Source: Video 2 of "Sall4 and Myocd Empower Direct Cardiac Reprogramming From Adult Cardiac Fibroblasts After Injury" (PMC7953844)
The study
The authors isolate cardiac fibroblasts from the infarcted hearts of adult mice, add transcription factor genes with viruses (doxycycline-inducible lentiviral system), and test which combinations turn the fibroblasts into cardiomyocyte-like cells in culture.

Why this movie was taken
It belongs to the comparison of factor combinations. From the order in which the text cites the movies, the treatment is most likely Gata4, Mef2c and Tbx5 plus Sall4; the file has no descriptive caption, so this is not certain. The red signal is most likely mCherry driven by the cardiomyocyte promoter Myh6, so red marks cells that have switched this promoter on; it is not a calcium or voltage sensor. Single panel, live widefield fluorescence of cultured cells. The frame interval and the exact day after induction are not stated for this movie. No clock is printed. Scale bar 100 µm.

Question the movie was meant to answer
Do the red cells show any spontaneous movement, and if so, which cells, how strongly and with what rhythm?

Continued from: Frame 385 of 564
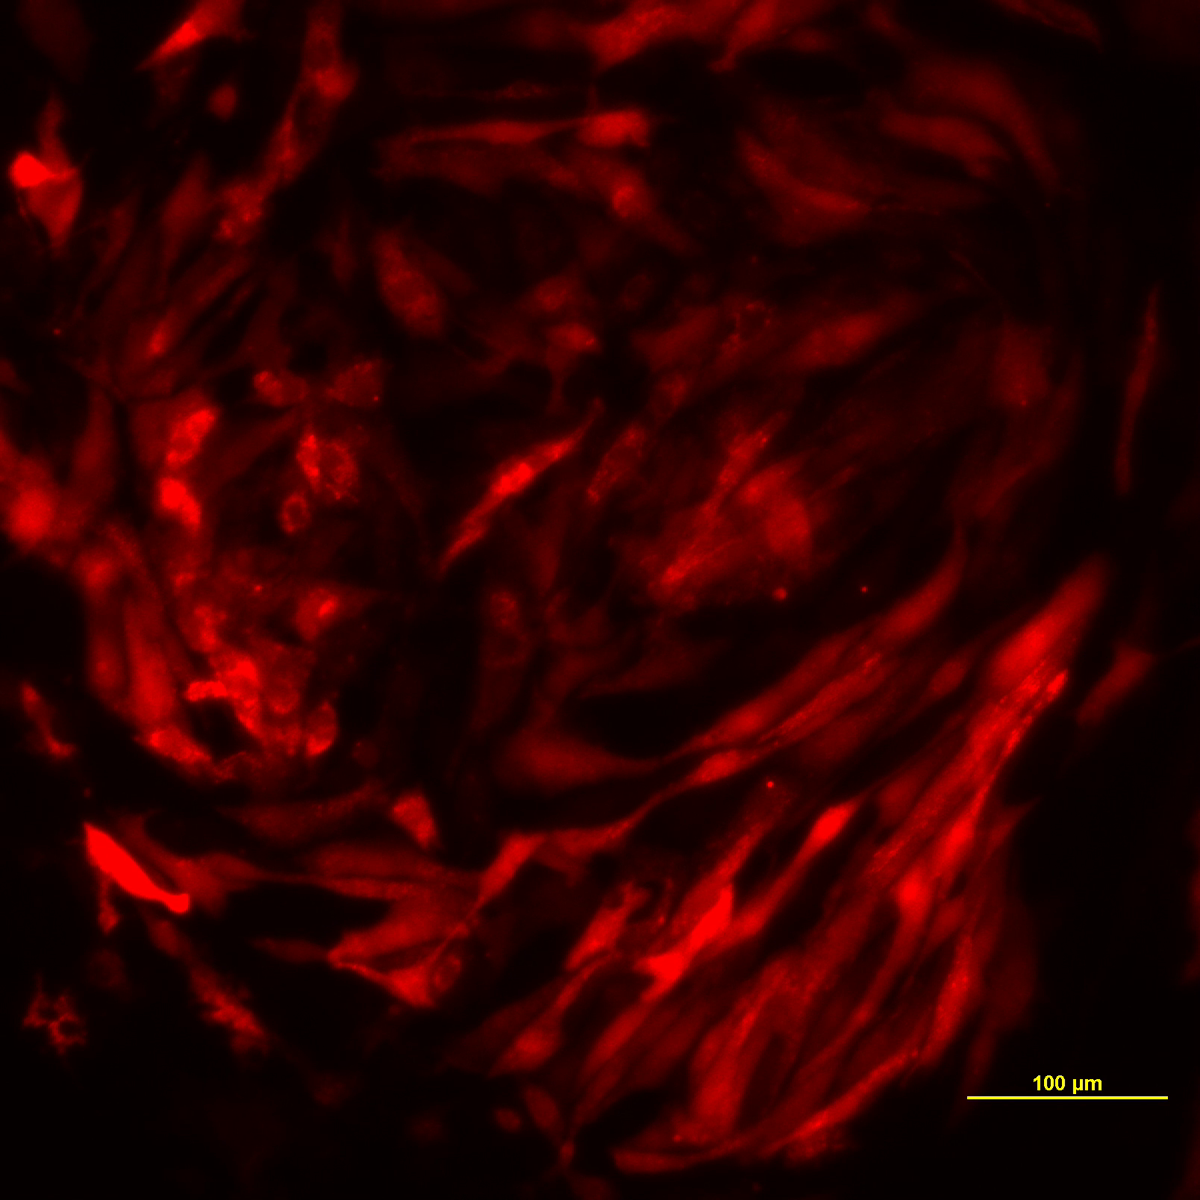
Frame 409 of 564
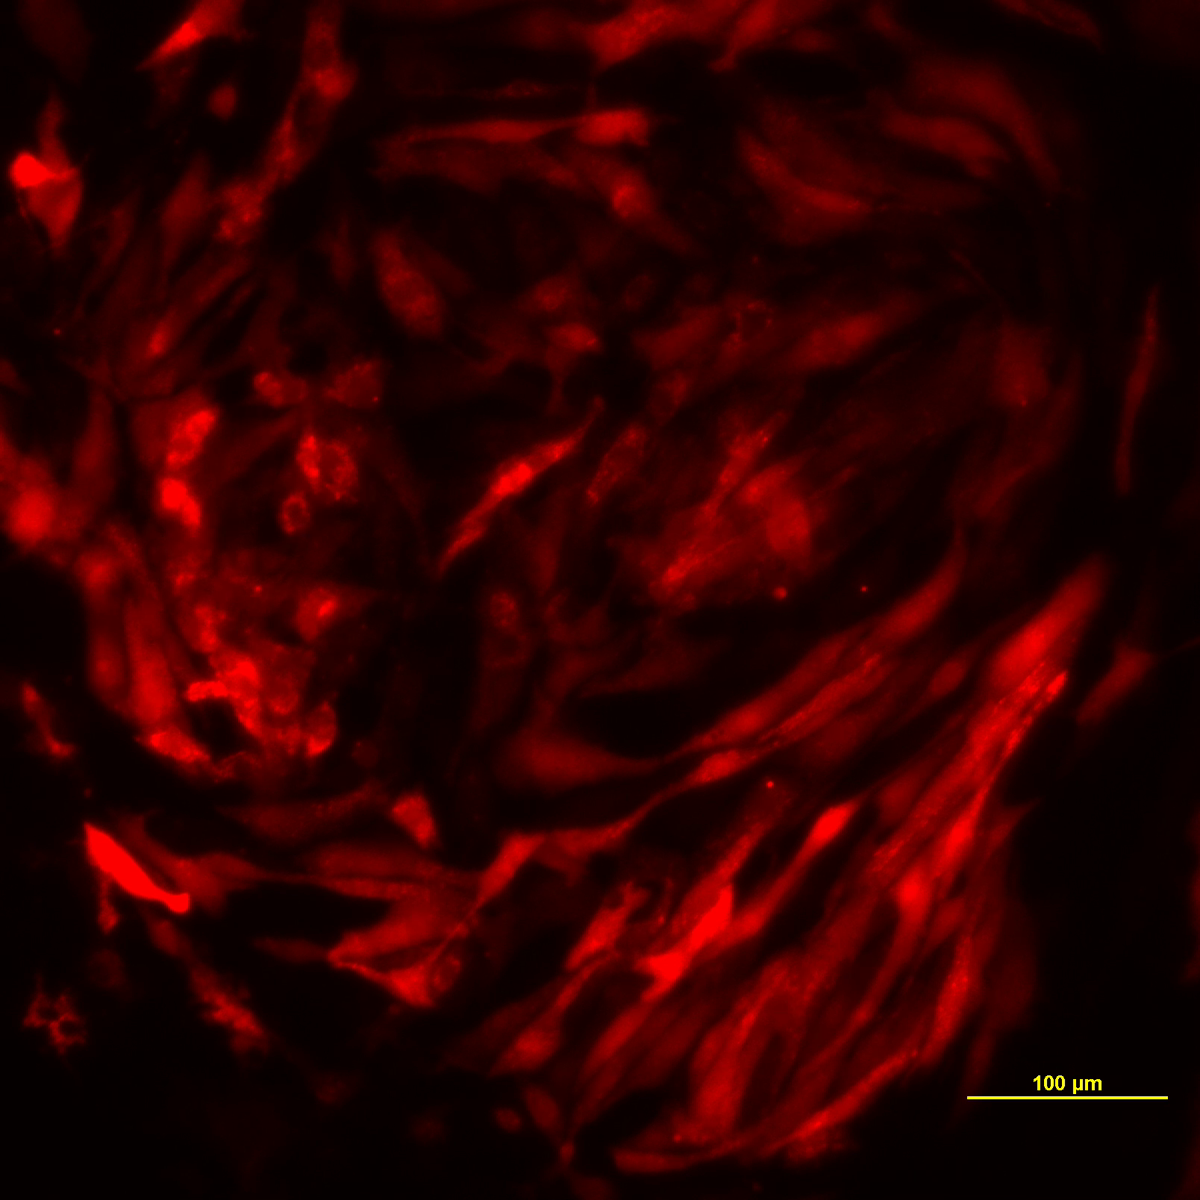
The patch completes a third contraction between frames 389 and 408. At frame 389 the centre converges as before: the granular cell's lower end and the upper-right cells each move about 2 µm toward one another, and the vesicle-like spot is carried about 2 µm. The left-hand ring-shaped cells begin in the same picture, at about 1.5 µm. From frame 399 the centre is recoiling, while the left-hand group reaches about 2 µm and the bundle's blunt end is drawn in by about 1.6 µm. At frame 408 nearly everything is back, and by frame 409 only remnants of a few tenths of a micrometre are left, mainly at the bundle end and in the left-hand cluster.

This pull starts 148 frames after the second, against 176 before, which favours a slow, fairly regular rhythm over rare chance events. The order within it varies: the left starts with the centre instead of after it, and the bundle follows instead of leading. The regions are therefore probably excitable on their own and loosely coupled. Since the top cell pulled one picture earlier, excitation could have spread from there, but this is unproven.

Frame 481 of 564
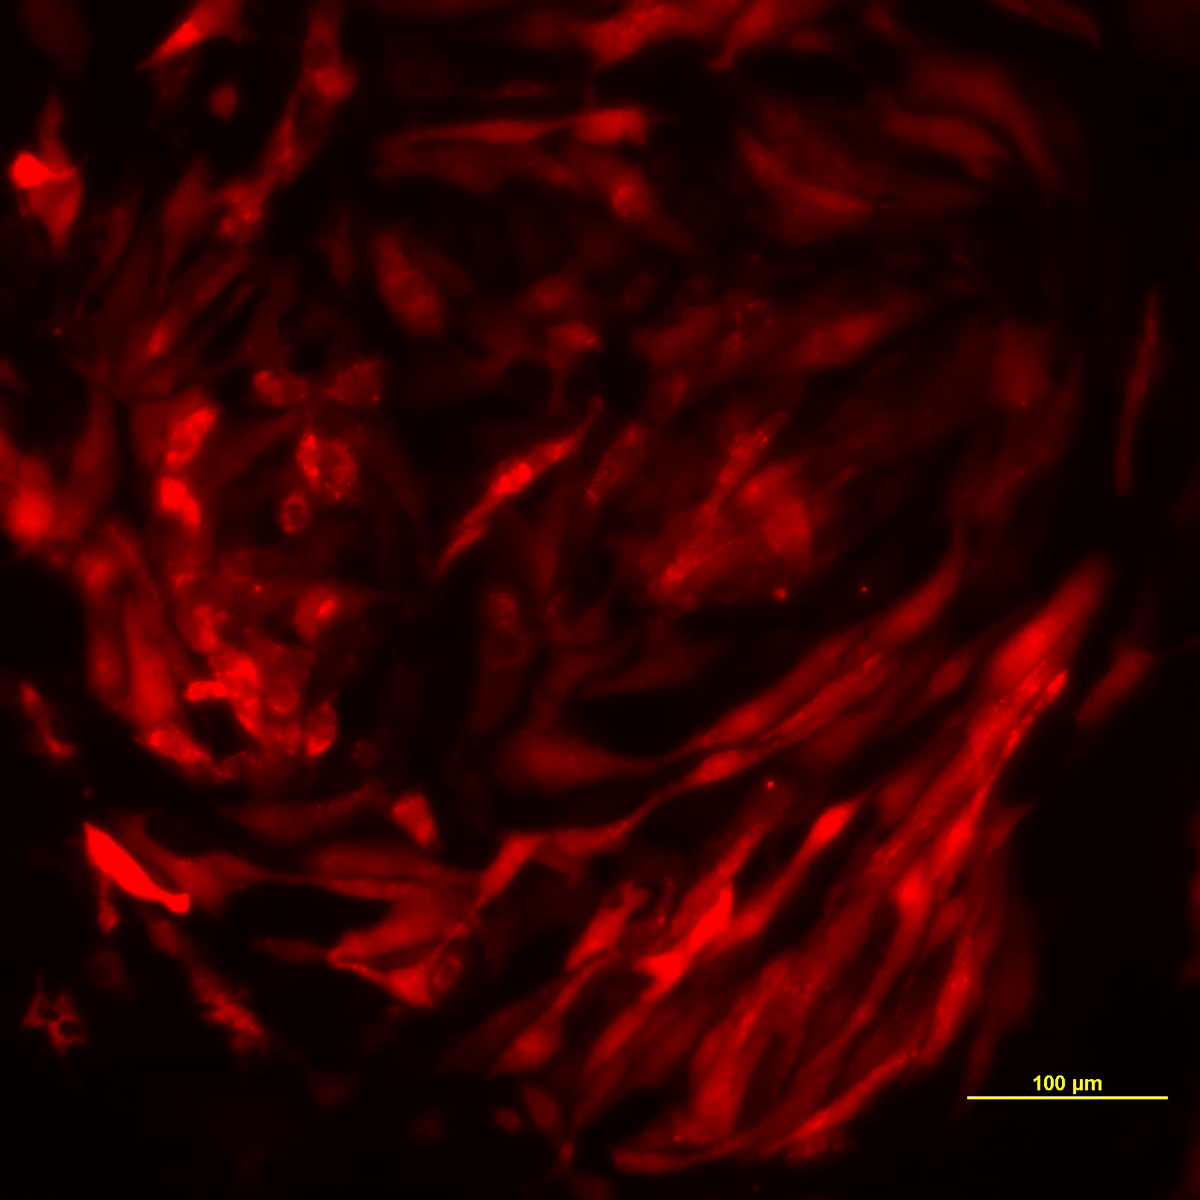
The main contractile groups rest through frame 480, the third long pause. The vesicle-like spot, the granular cell, the upper-right cells and the bundle end keep their relaxed positions in every picture, and the crowded left-hand cluster is still. The rounded cell at the left margin shifts by about 1 µm near frame 445 and returns, its fourth such movement. At frame 481 the cells at the top edge shift by about 1 µm, and those in the upper left by about 0.7 µm, as the same cells did at frames 93 and 223.

The quiet centre fits its rhythm so far. The three central pulls began 176 and 148 frames apart, so the next would not be expected before about frame 537. The upper-left cells run on a schedule of their own, firing while the centre is at rest. That is hard to explain by one pacemaker driving the whole patch, and suggests several weakly coupled foci, probably because gap junctions are sparse or non-excitable cells lie between them.

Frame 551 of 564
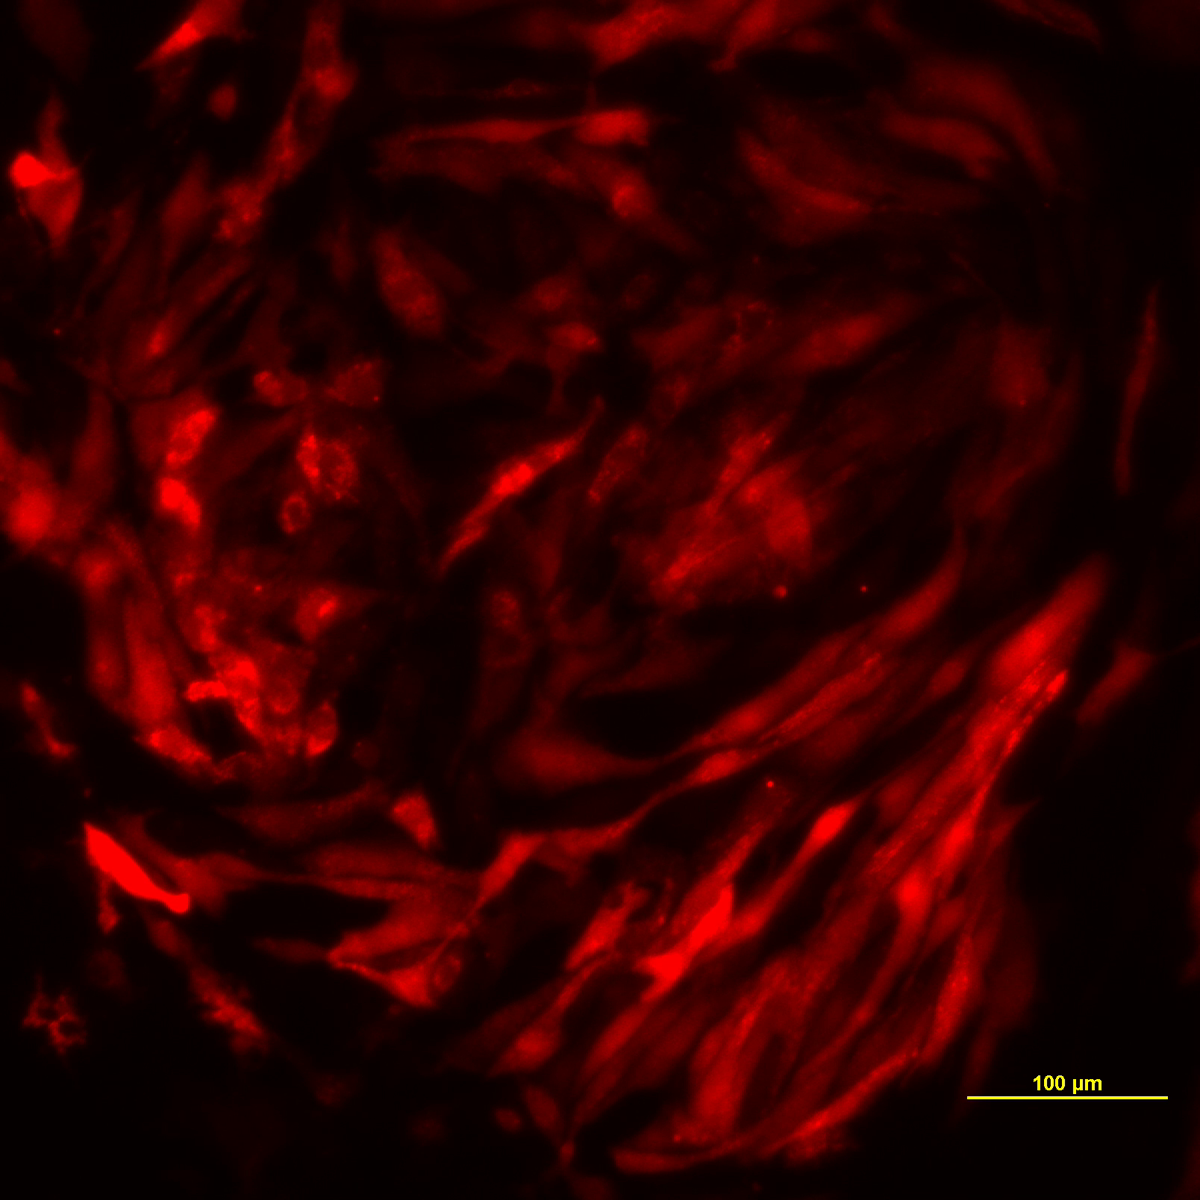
The central cells begin a fourth contraction at frame 546, seen unchanged at frame 551. The vesicle-like spot moves about 1 µm toward the granular cell, the granular cell's lower end moves about 1.3 µm toward the upper right, and the upper-right cells move about 0.7 to 1 µm to meet them. The bundle end and the left-hand cluster have not moved. Earlier in the stretch, the long top cell contracted alone from frame 490, by about 1.3 µm, one picture after the upper-left cells, and relaxed without drawing in the centre.

The focus and direction match the previous central pulls, at about half their size, so the cells were probably caught while still shortening. The pull starts 157 frames after the third. The intervals of 176, 148 and 157 frames describe a slow rhythm that varies by less than a fifth, closer to a pacemaker than to rare chance activation. The solitary beat of the top cell shows that excitation there does not always spread to the centre.

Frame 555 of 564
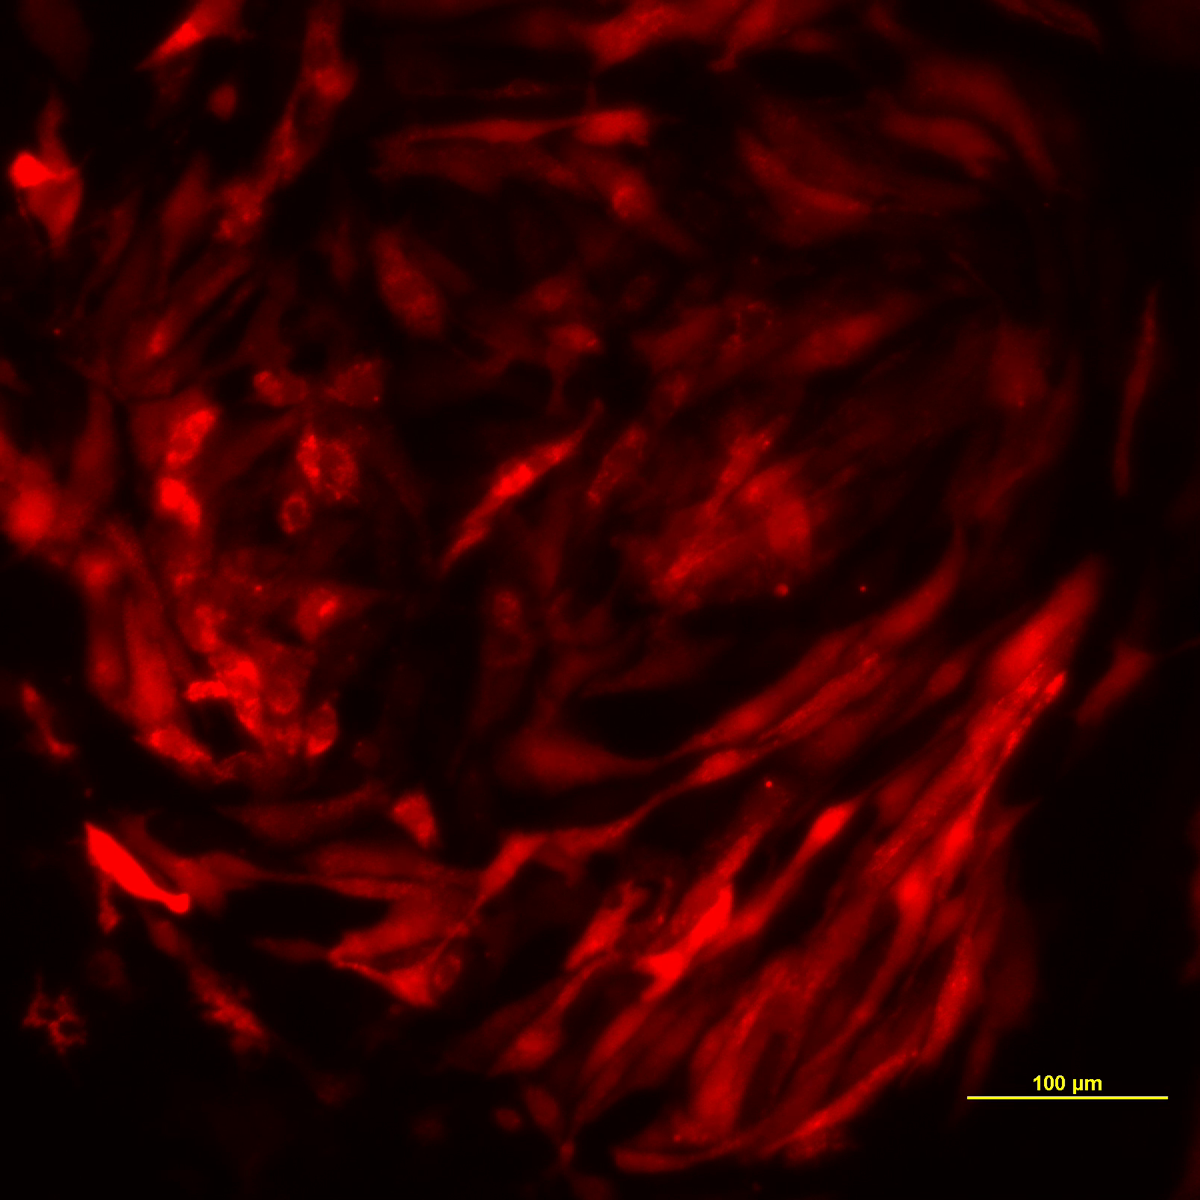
The fourth contraction deepens at frame 555. The vesicle-like spot, about 1 µm in at frame 551, is now about 2.2 µm toward the granular cell, and the cell's lower end has gone from about 1.3 to 1.9 µm. The upper-right cells approach from the other side by about 1.4 µm. The blunt end of the broad bundle cell is drawn in by about 1.5 µm along the bundle, having not moved at all in the previous picture. The crowded left-hand cells are still nearly at rest.

The shortening took two pictures to develop here, so this beat happened to be sampled on its way up, where the earlier central pulls were first caught near their peak. The bundle joins one picture after the centre, as in the third contraction. Its displacement is largest at the upper end and slightly reversed at depth, so the bundle shortens along its length and is not simply carried with the centre. Delayed excitation from the central cells would explain this, but mechanical stretch could also trigger it.

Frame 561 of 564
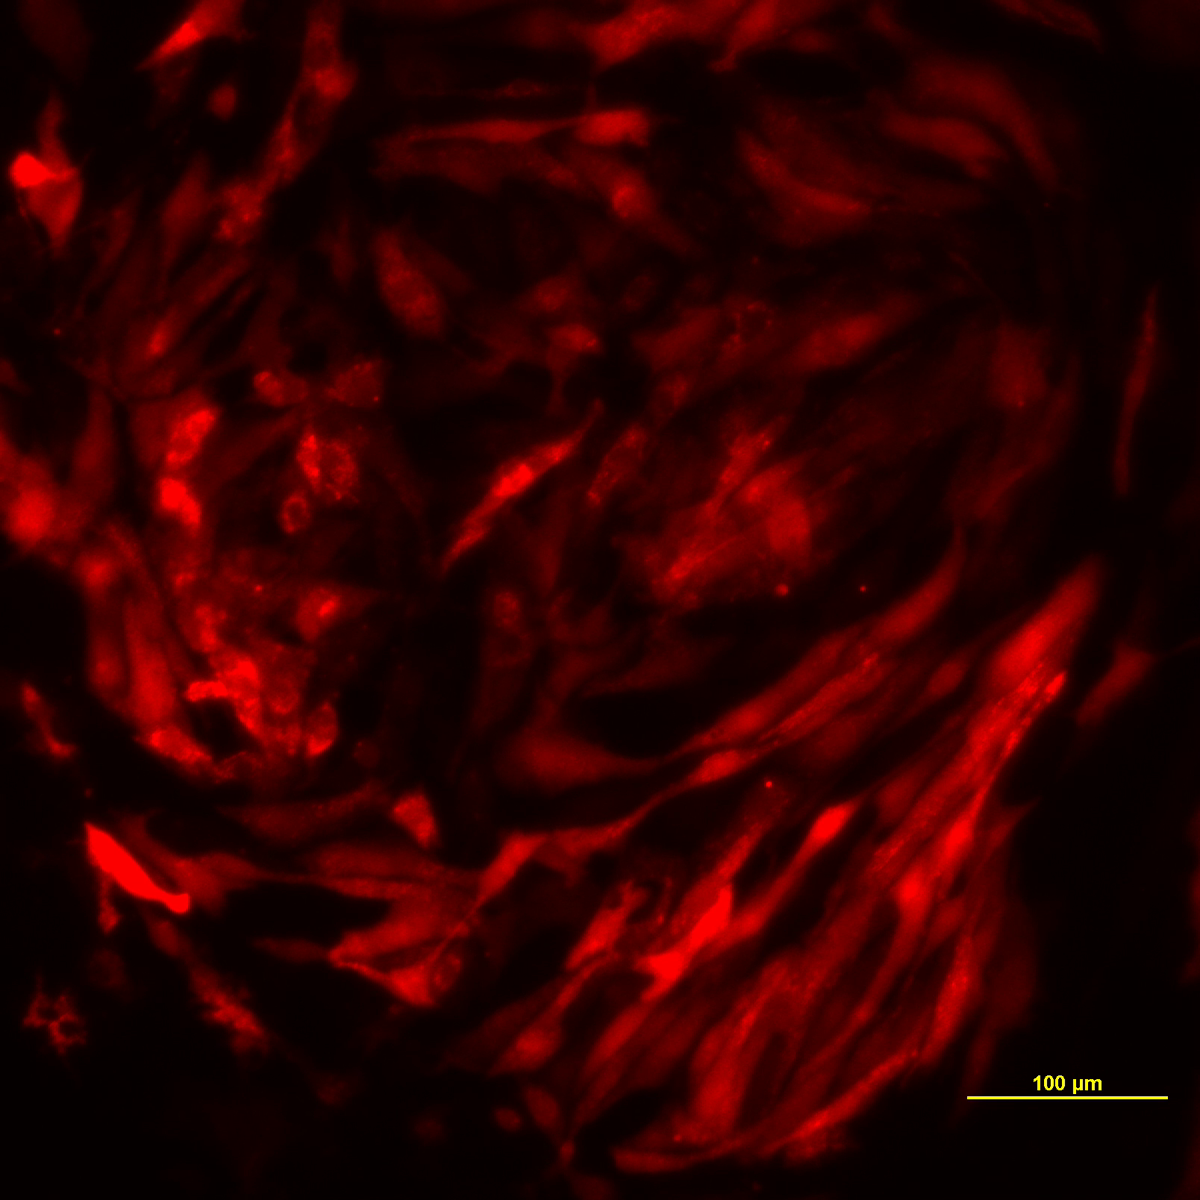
The central cells and the bundle end are still shown contracted at frame 561. The file repeats the frame 555 picture up to frame 563, so the missing recovery reflects sampling and not slow calcium removal or lingering tension. The vesicle-like spot, the granular cell, the upper-right cells and the blunt end of the bundle all sit where the fourth contraction took them, and the left-hand cluster has still not joined.

In the earlier cycles the left-hand group contracted with the centre or one picture later. By now two pictures of this contraction have passed without it, so the link between the two groups is not obligatory: excitation may be slower this time, may have failed to cross, or may always have arisen separately on each side.

The patch has thus made four central contractions with a slow, fairly steady rhythm, and other regions have beaten with their own timing. Myh6 promoter activity here goes with real but weak contractile function, with displacements of 1 to 3 µm and loose coordination between regions.

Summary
Cardiac fibroblasts from infarcted mouse hearts have switched on a reporter, most likely Myh6 promoter-driven mCherry, under factors that are probably Gata4, Mef2c, Tbx5 and Sall4. The patch contracts spontaneously, region by region, and relaxes fully each time. The central granular cell and the dim upper-right cells converge by about 2 µm at frames 65, 241 and 389, and again from frame 546 to 563. The crowded left-hand cells contract by up to about 3 µm at frames 75 to 92, 251 to 268 and 389 to 407. The parallel bundle shortens weakly with each central pull, its upper end moving in by about 1 to 2 µm. Small groups at the top, upper left and left margin beat with their own timing. Between contractions the cells rest within about 0.1 to 0.2 µm of the same positions. The last picture, frame 564, shows the centre mostly relaxed; the left-hand group has not joined the fourth contraction by then.

The file repeats each picture for about nine frames, so its 564 frames hold about 62 moments. A region that seems to hold its contraction for several frames may be one picture shown repeatedly.

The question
Yes, the reporter-positive cells move spontaneously, with true cycles of contraction and relaxation. At least four regions take part: the centre with the upper right, the left-hand cluster, the parallel bundle, and the top. Roughly three quarters of the reporter-positive area moves by more than 0.5 µm at some point, although part of that is passive dragging. Displacements are weak, about 1 to 3 µm. The central rhythm is slow and fairly regular, with pulls starting 176, 148 and 157 frames apart (19, 16 and 17 pictures), each seen contracted in one to three pictures. No rate in seconds can be given, because the picture interval is unknown. The regions are only loosely coordinated: the left contracts one picture after the centre twice and with it once, and the bundle leads, coincides or follows. A companion phase-contrast movie that overlays on the same patch shows the same separate groups, with the left-hand group sometimes contracting without the centre. Voltage and calcium are not reported, so electrical coupling is inferred, not seen.

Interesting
First, reporter brightness does not predict movement: across the patch, the brightest areas move no more than dim ones, and the strongest convergence lies among dim cells. Promoter activity, cell thickness and contractile assembly probably vary separately. I am confident of the mismatch, not its cause. Calcium imaging, then α-actinin staining of the same cells, would test it.

Second, neighbouring regions beat in a changing order. Several pacemaker foci with weak gap-junction coupling would explain this best; coupled myofibroblasts are known to slow conduction in cardiomyocyte layers (PMC10920281). Slow spread from one focus, or triggering by stretch, remains possible. I am fairly confident that the order varies and less confident of the cause. High-speed voltage or calcium imaging, point pacing, a gap-junction blocker and connexin 43 staining would separate these.

Third, the granular and ring-like left-hand cells make some of the largest movements, so they sit in, or are dragged by, a working contractile group. They may be stressed or vacuolated cells riding on contracting neighbours, or contracting cells themselves. I am confident of the movement, not of which cell makes the force. Viability dyes, sarcomere staining and traction imaging would tell.

